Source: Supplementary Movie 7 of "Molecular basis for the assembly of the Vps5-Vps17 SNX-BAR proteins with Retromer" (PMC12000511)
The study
The authors examine how the yeast Retromer complex and the sorting nexins Vps5 and Vps17 interact, using binding assays, structures, yeast cells and purified proteins on artificial membranes.

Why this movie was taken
It is the wild-type condition of a pair; the other movie uses a Vps5 with four point mutations in its N-terminal region. There are no cells. Thin lipid membrane tubes (containing 5% PI(3)P) lie on a coated glass coverslip and run left to right. Purified S. cerevisiae Retromer tagged with mClover (25 nM) and Vps17 with wild-type Vps5 (25 nM, apparently unlabelled) are supplied in buffer. Spinning disk confocal imaging. Three stacked panels show the same field: top, red; middle, green; bottom, merge. Green is most likely Retromer-mClover; red is most likely the fluorescent lipid tracer in the tubes (probably Texas Red DHPE; the movie description does not name it). The printed clock runs from 0 to 555 s, about 5 s per frame. The scale bar length is not stated.

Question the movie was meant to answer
How do the Retromer and lipid signals on the tubes behave over time when Vps5 is wild-type?

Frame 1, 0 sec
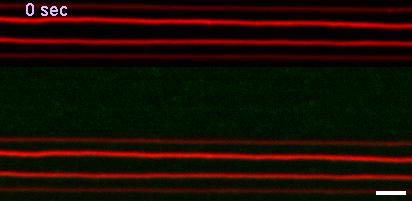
This is a coat-assembly reaction rebuilt from purified parts, with lipid tubes standing in for the tubules that carry cargo receptors out of the endosome. In yeast, the sorting nexins Vps5 and Vps17 pair up, their PX domains bind PI(3)P, and their BAR domains favour and stabilise curved membrane. Retromer (Vps26, Vps29 and Vps35) binds membrane weakly by itself and is recruited largely through the sorting nexins, over which it forms arches in the assembled coat [PMC7990337]. In closely related reconstitutions such coats form concentrated domains on tubes and squeeze them to a narrower radius [PMC13043683]. Here Vps5 has its normal N-terminal region, the part altered in the paired movie, so the experiment asks how well Retromer loads when that contact is intact, and whether the membrane changes shape beneath it.

At 0 s the tubes appear essentially uncoated. Retromer-mClover gives a faint, diffuse signal, with at most a trace along the lower bright tube that emerges only when the signal is averaged along its length. The lipid tracer is continuous and nearly even along all four tubes, with no obvious constrictions. Two tubes carry two to three times more lipid signal than the outer two, probably because they are wider; extra bilayers could contribute, but the outer tubes are about equally sharp, so focus is an unlikely reason. Vps5 and Vps17 are apparently unlabelled, so they could already be bound without being seen.

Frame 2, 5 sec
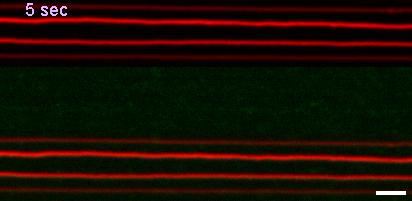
Retromer has not visibly started to assemble: over these 5 s the Retromer-mClover signal stays faint and diffuse, with no line or patch standing out along any of the four tubes. The lipid tracer also stays continuous and nearly even, so no stretch of membrane has been measurably narrowed. The two brighter tubes keep the same gentle bends and merely move together as the whole field shifts, so the membrane itself is not visibly fluctuating or being bent by protein.

A lag is plausible at 25 nM. Protein must first reach the tubes, Vps5–Vps17 must bind PI(3)P, and enough complexes must probably gather to seed a coat that holds Retromer. The frames cannot say which step is limiting, since the sorting nexins are apparently unlabelled and a few scattered Retromer complexes would be lost in the background.

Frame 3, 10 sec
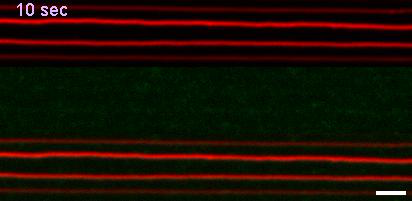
The system is still in its lag at 10 s: Retromer-mClover remains faint and diffuse, with no line or patch growing along any of the four tubes. One very faint speck beside the lower bright tube has been detectable since the start and keeps its place, but it lies clear of the lipid line, so it is more likely protein on the glass than Retromer on membrane. The lipid tracer is still continuous and nearly even, so no coat has yet narrowed the membrane to a degree this imaging can detect. The tubes keep their shallow bends as the whole field shifts, so nothing suggests that protein is bending them.

The lag has therefore lasted at least 10 s with wild-type Vps5, so an intact N-terminal region does not make Retromer load at a visible density immediately. Sparse binding, by unlabelled Vps5–Vps17 or by single Retromer complexes, could still be under way below detection.

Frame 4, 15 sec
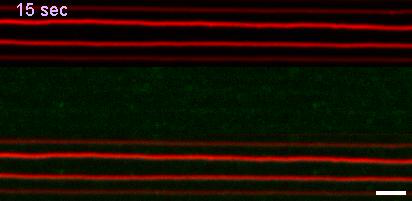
Retromer still shows no coat: the only new feature is that two faint Retromer-mClover specks now stand clearly above the diffuse signal, with a third barely above noise. They lie in a row alongside the lower of the two brighter tubes, but the two clear ones sit about a full tube image-width away from its lipid line. The two channels are well aligned, so a colour offset does not explain the gap.

They are therefore most likely small aggregates or single complexes held on the coated glass rather than seeds held by Vps5–Vps17 on membrane. Seeds should sit on the tube, brighten and lengthen along it. The lipid tracer remains continuous and nearly even beside them, so there is no sign yet of membrane narrowing.

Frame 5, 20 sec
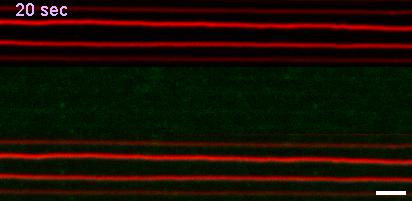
Retromer has still not begun to build a visible coat. Of the faint Retromer-mClover specks beside the lower of the two brighter tubes, the two clearest remain in place without lengthening, while the weaker one between them has sunk back into the background. Persistence makes those two more likely to be real protein than camera noise, but they stay clear of the lipid line and keep their position relative to the field, so protein stuck to the glass fits best.

Averaged along their length, the tubes may be just starting to gain Retromer over the glass between them, but barely beyond noise. The lipid tracer remains continuous along all four tubes, which keep their bends while the field shifts, so there is no sign that bound protein is narrowing the membrane. With wild-type Vps5, the lag before visible Retromer loading now reaches at least 20 s.

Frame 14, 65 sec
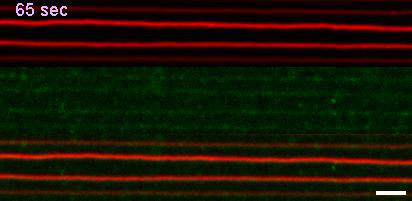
Retromer is now loading onto the membrane: averaged along their length, three tubes already show a Retromer-mClover line by about 25 s and all four by 30–35 s, and the lines are clear by 50–65 s. The Retromer signal rises while the lipid signal stays steady, which argues against simple bleed-through. The likely cause is Vps5–Vps17 accumulating on PI(3)P and capturing Retromer, though the unlabelled sorting nexins cannot be followed.

Loading is weak and slightly uneven but spread along the tubes, which suggests sparse binding at many sites rather than one coat growing from a single seed. The two outer tubes carry Retromer signal comparable to the brighter pair with only about a third of the lipid, perhaps because thinner tubes favour binding. The brightest speck, which appeared by 35 s, lies between tubes, so it is probably glass-bound protein. The lipid tracer shows no local narrowing.

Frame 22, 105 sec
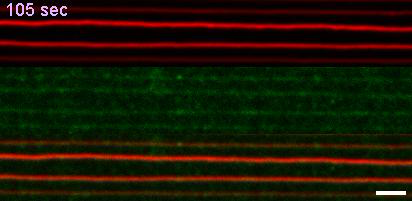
Retromer keeps loading slowly onto all four tubes. The Retromer-mClover lines are modestly clearer and more continuous at 105 s than at 65 s, with no abrupt jump and no front moving along a tube. Such gradual, tube-wide gain supports binding at many sites, with Vps5–Vps17 probably still building up and supplying new places for Retromer to dock.

The loading is becoming grainier. A compact Retromer spot appears on the upper outer tube by 100 s and is still there at 105 s. It could be a cluster seeding a denser coat, or an aggregate that landed from solution; lengthening along the tube would favour the first. Other brighter stretches mostly shift between frames, so they are not yet stable domains.

The speck between tubes has dimmed, through bleaching, release or drift out of focus, and never spread, consistent with protein off the membrane. The lipid tracer stays continuous and steady, including beneath the new spot, so Retromer is accumulating without detectable narrowing.

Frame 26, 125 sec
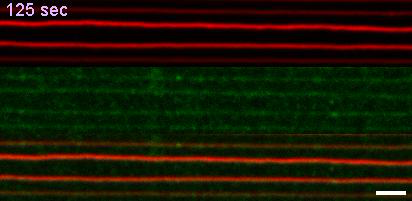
Retromer keeps loading at about its earlier pace: the Retromer-mClover lines gain roughly another 15% over these 20 s, spread over all four tubes and hard to see through frame-to-frame flicker. Binding has therefore not yet come into balance with release, which fits Vps5–Vps17 still arriving and offering Retromer new places to dock.

The compact Retromer spot on the upper outer tube has now lasted about 25 s, fluctuating in brightness but neither lengthening nor sliding along the tube. A small cluster diffusing freely in fluid membrane should wander, so this one is probably held in place, either by a tight scaffold or by contact with the glass. Its failure to spread gives no support to its being a growing coat seed. A second spot stands out on the lower bright tube at 125 s, essentially only in that frame, so it could be a new cluster or a passing aggregate.

The lipid tracer remains continuous and steady beneath both spots, so no narrowing is detectable.

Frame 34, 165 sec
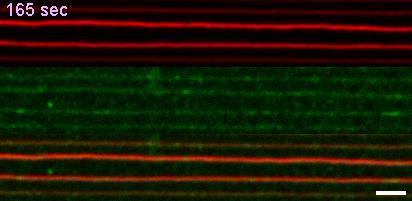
Retromer is still loading steadily: the Retromer-mClover lines on all four tubes gain roughly another 20–30% between 125 and 165 s, and the gain is becoming patchy on the bright pair. On the lower bright tube, one brighter stretch near the left end keeps reappearing at the same place and stands out again at 165 s, so it may be a small local enrichment where several Vps5–Vps17 complexes hold Retromer together. A longer stretch near that tube's other end is prominent only at 165 s, and would have to persist to count as a coat domain.

The compact spot on the upper outer tube brightens at 145–155 s, then falls back by about half by 160–165 s without spreading. Such swings suit a small cluster that gains and loses Retromer, or moves slightly in focus, better than a tight, growing scaffold. The spot seen on the lower bright tube at 125 s did not persist. A new Retromer particle appears abruptly between the two bright tubes at 145 s and stays put, most likely an aggregate stuck to the glass.

The lipid tracer remains continuous, with no clear narrowing beneath the brighter stretches.

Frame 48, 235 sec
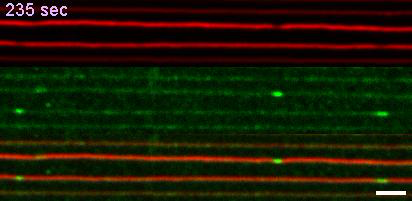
Retromer has moved from sparse binding to building dense coat patches, and the membrane is thinning beneath them. The first forms near the right end of the lower bright tube: the long, dim stretch of 165 s disappears as a short bright Retromer-mClover cluster takes over at its inner edge at 185–195 s, then lengthens to 235 s. On the upper bright tube, a second cluster emerges by 180–190 s, shifts along the tube with its faint lipid dimming at 200–210 s, and brightens sharply by 215–225 s over a clear lipid notch. The stretch near the left end of the lower tube locks in abruptly at 220 s, after hovering as a weak enrichment since about 130 s. Lipid loss is smaller under both lower patches.

Near the left end of the upper tube, Retromer also gathers from 175 s, but stays dimmer and looser.

Long loose enrichment followed by a sudden switch suggests cooperative assembly, with Vps5–Vps17 probably co-assembling and squeezing the tube. Tracer exclusion or a break could also dim the lipid. The outer tubes show no such patches; the compact spot on the upper one still fluctuates in place without spreading. Sparse loading alone therefore does not predict where dense coats form.

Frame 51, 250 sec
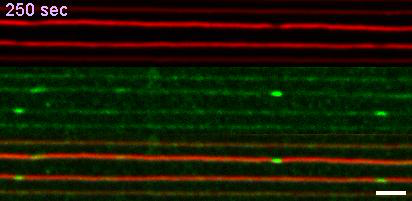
Retromer is building up a further enrichment on the upper bright tube while the established coats persist. The loose patch near the left end of that tube brightens and lengthens by 245–250 s, and the lipid tracer dims modestly at the same place. It is still dimmer and less compact than the established coats, so it is probably a crowded precursor. It repeats, at another site, the pairing of Retromer gain with lipid loss, so local narrowing under Vps5–Vps17–Retromer remains the likeliest reading. A further, weaker enrichment between the two patches is compact at 250 s and could be the next seed.

The older dense cluster on this tube stays bright, and its lipid notch looks a little wider. The tube's two sides stay aligned without pulling apart, which favours a narrowed tube over a break, although attachment to the glass could also prevent retraction. The two lower-tube patches change little, so patches start and grow independently. The outer tubes still carry only sparse Retromer.

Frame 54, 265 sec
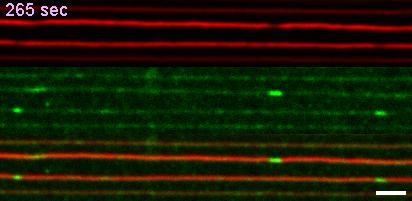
The coat on the upper bright tube is now growing by extending along the membrane. Its Retromer-mClover patch lengthens steadily by roughly a third between 250 and 265 s without getting wider across the tube, and the lipid-poor stretch beneath it stays matched to it. This fits new Vps5–Vps17 and Retromer joining at the coat's edges and drawing more of the tube into the narrowed state. The centre's display brightness may be saturated, so the frames cannot show whether it is also becoming denser.

On the lower bright tube, the two patches hold their Retromer signal with little lengthening, but a lipid dip becomes clearer under the patch near one end. Narrowing may therefore continue after Retromer has largely loaded, perhaps as unlabelled sorting nexins pack more tightly.

The weak enrichment I suggested as the next seed has faded into the sparse signal, so it has not matured. The outer tubes remain sparsely bound.

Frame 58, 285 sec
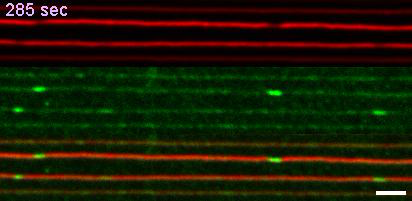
The loose Retromer enrichment near one end of the upper bright tube has condensed into a compact coat. At 265 s its Retromer-mClover signal was long, dim and uneven; by 270 s it is short and intense, and it then holds its place, lengthening slightly at most. The broad, shallow lipid dip beneath it becomes a sharper, deeper notch by 285 s. Such an abrupt switch suggests that loosely bound complexes lock together once crowded enough, with Vps5–Vps17 curvature and Retromer contacts probably reinforcing each other as the tube narrows. Gathering of protein already on the membrane could explain the shortening, but the summed Retromer signal of the patch also rises, so recruitment from solution or from neighbouring tube adds to it.

On the lower bright tube, a weaker enrichment spreads out at 270 s and is compact again by 280–285 s with slight lipid dimming, so it may be another precursor. The established coats change little, and the outer tubes remain sparsely bound.

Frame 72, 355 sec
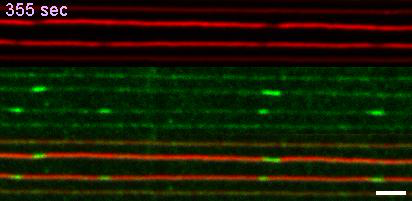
The lower bright tube is nucleating two more coats while some older ones keep growing. A new site nearer the right end goes from faint and broad at 295–305 s to a compact Retromer-mClover spot at 310–315 s, and its lipid drops in the same frames. The weak enrichment I called a possible precursor at 285 s is compact by 300–320 s, then brightens abruptly at 335 s as its lipid dip deepens, so that reading holds up. Gain of Retromer density and lipid loss come together at both sites, so membrane narrowing probably accompanies the locking of the coat.

The oldest coat on the upper bright tube lengthens by about another third, with its lipid-poor stretch, but more slowly than at 250–265 s, and stops by about 335 s. Almost all the gain is at its left edge, perhaps because the other is pinned by contact with the glass or limited by its supply of complexes. On the lower tube, the coat near the right end lengthens by about a quarter, also leftward, while the one near the left end barely changes. A particle that appears just beside the lower outer tube at 320 s does not spread, so it is probably glass-bound. The outer tubes remain sparsely bound.

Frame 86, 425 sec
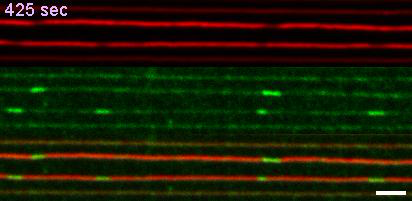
The reaction has shifted from starting new coats to selectively extending existing ones: no new coat forms between 355 and 425 s. On the lower bright tube, the younger coat nearer the left end lengthens by about a quarter to a third, mostly by 375 s, and its lipid-poor stretch lengthens with it. The older coat at that end of the tube dims until about 390 s, then extends abruptly by about 40% at 395–420 s, almost entirely toward the left end. Its lipid-poor stretch lengthens with it. This pause and sudden extension suggests that an edge can stall until enough loosely held Retromer and sorting nexins gather beside it to lock in.

The other four coats change little. The long coat on the upper bright tube has stopped lengthening, and the other young coat stays short while its lipid notch persists. Since neighbours on one tube behave differently, local limits such as glass contact probably matter as well as protein supply; rising membrane tension could also oppose further narrowing. None of the established coats disassembles, so they are stable over this minute. The outer tubes remain sparsely bound.

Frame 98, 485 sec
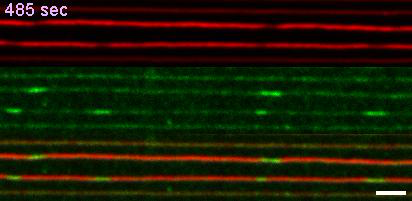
Coat assembly is approaching a plateau. All six Retromer coats persist on the two bright tubes, none has nucleated since 355 s, and growth is now limited to slow edge extension. The clearest gain is in the coat near the left end of the upper tube, which lengthens by about a fifth, mainly as a dim tail on one side, while its lipid-poor stretch widens with it. The coat near the right end of the lower tube gains about a tenth. The other four change little or stay within frame-to-frame flicker. Retromer in a tail of lower density could be a loosely packed edge, or a dense one too short to resolve.

The lipid dips persist under the coats and neither deepen clearly nor break open, as expected if packed Vps5–Vps17 and Retromer hold the tube at a set radius. Falling free protein, membrane tension or glass contact could slow further growth, while bleaching could hide continued loading. Sparse Retromer remains on the outer tubes without condensing, so time alone has not converted sparse binding into coats there.

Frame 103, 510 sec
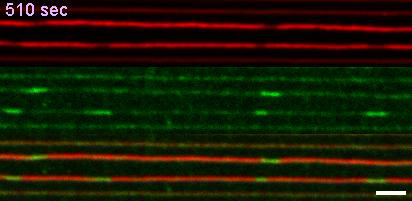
The coats are near steady state: no coat nucleates, disassembles or changes length beyond frame-to-frame flicker between 485 and 510 s, and the long coat on the upper bright tube keeps its length and lipid notch. The persistence of both signals together fits a locked scaffold that holds the tube narrow; in related reconstitutions SNX-BAR–Retromer coats neither take up nor exchange sorting nexins with solution once formed [PMC13043683].

The dim left flank of the younger coat nearer the left end of the lower bright tube rises and falls between frames, and the flanks of the other coats vary similarly. Because the flank's inner border falls on a video-compression boundary, these fluctuations cannot be read as Retromer leaving and rejoining the coat. Exchange of Retromer itself remains possible but is not shown here.

The outer tubes still hold only sparse Retromer.

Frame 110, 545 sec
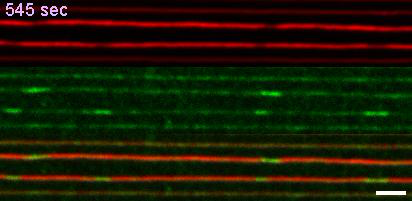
The coats remain near steady state, with one still creeping outward. All six Retromer coats persist between 510 and 545 s and none nucleates. The coat near the right end of the lower bright tube lengthens by about a tenth from 525–530 s, so slow edge addition has probably not stopped there, although the gain is only a little beyond flicker.

The coat near the left end of the upper bright tube gains Retromer-mClover at its right edge at about 520–540 s, part of which has faded by 545 s, so it is not yet a settled extension. The other coats keep their lengths within flicker.

The lipid notches stay in place under all six, so the narrowed state outlasts small fluctuations in Retromer signal. A stable Vps5–Vps17 scaffold could explain that, but it is unseen. The outer tubes still carry only sparse Retromer.

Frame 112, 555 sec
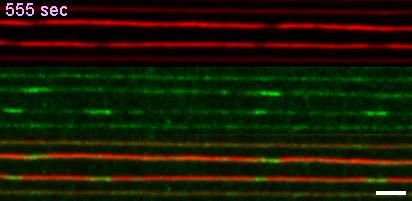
The system ends near steady state: all six Retromer coats and their lipid notches persist from 545 to 555 s, without a new dense coat or a break. The coat near the right end of the lower bright tube varies slightly from frame to frame but remains a little longer than at 510 s, so its slow outward creep may be real. A brighter flank on the younger coat nearer the left end appears only in the last frame, too briefly to interpret. A small spot between the upper tube's two coats lasts two frames without lipid loss, too briefly to call a seed.

With wild-type Vps5, sparse Retromer binding thus gave way to local coats that probably narrow the membrane, on only two of four tubes. The outer tubes carry no more lipid per length than the coated stretches of the bright tubes, so they may already be about as narrow as a coat would make them, leaving little constriction to see. They also never gained dense Retromer patches. Vps5's N-terminal contribution requires the mutant comparison.

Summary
Vps5–Vps17 binds PI(3)P and recruits Retromer; together they form coats that stabilise curved membrane. Here only Retromer-mClover is visible, so the sorting nexins' part is inferred. At 0 s the tubes carry almost no visible Retromer. From about 25–35 s Retromer loads sparsely along all four tubes and keeps rising for minutes, while the lipid stays even. Dense Retromer clusters then form one by one on the two lipid-rich tubes: three between about 185 and 225 s, one at 270 s, and two between 310 and 335 s, giving six coats. The lipid tracer dims beneath each, probably because the coat squeezes the tube. Slow loose enrichment, then a rapid switch, suggests cooperative assembly. Most coats lengthen along the tube, at different times and by different amounts, and the lipid-poor stretches grow with them. After about 425 s growth slows towards a plateau. All six coats persist to 555 s, and the outer tubes keep only sparse Retromer.

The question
With wild-type Vps5, Retromer first binds diffusely, then concentrates into discrete coats that lengthen and persist, while lipid signal falls at the same places. Compare 0 and 65 s (sparse loading), 235 s (dense clusters, first clear lipid notch), and 425 and 555 s (six coats with matching dips, the lipid falling to roughly 35–60% of its level on bare tube). Constriction is the likeliest cause of the dips: they track the coats, and in related work the same pairing was calibrated as narrowing to about 19 nm radius [PMC13043683]. Tracer exclusion is not ruled out and no radius is measured here. In the companion movie with mutant Vps5, Retromer still loads along all three tubes, but its brightest stretches stay near twice the line's typical level, against four to eight times on the coated wild-type tubes. They are broad and weak, with shallower lipid variation. This fits a role for the Vps5 N-terminal region in condensing the coat rather than in first recruitment. It is one movie each, the mutant tubes may be wider, and display scaling may differ.

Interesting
First, dense coats form only on the two lipid-rich tubes, although all four bind Retromer sparsely. The outer tubes' lipid level is already no higher than that beneath the coats, so they may start near the coated radius. Related work found more Retromer in coats on tubes of larger starting radius [PMC13043683]. Confidence is low with four tubes; many tubes of calibrated radius would test it.

Second, loose enrichments abruptly shorten and brighten as the lipid dip sharpens, most clearly at 180–195 s and 265–270 s. This could be crowded complexes locking into a scaffold. Confidence is moderate for the sequence, low for the mechanism. Labelling Vps5–Vps17 in another colour and imaging faster would show whether sorting nexins condense first.

Third, coats grow unevenly: three extend almost only from the edge facing the left end of the tubes, and one of them pauses for over a minute before lengthening by about 40% around 395–420 s. Pinning to the glass, local supply or buffer flow could cause this. Confidence is moderate for the one-sided growth, low for the cause. Reversing the flow, or following many coats on suspended tubes, would test it.

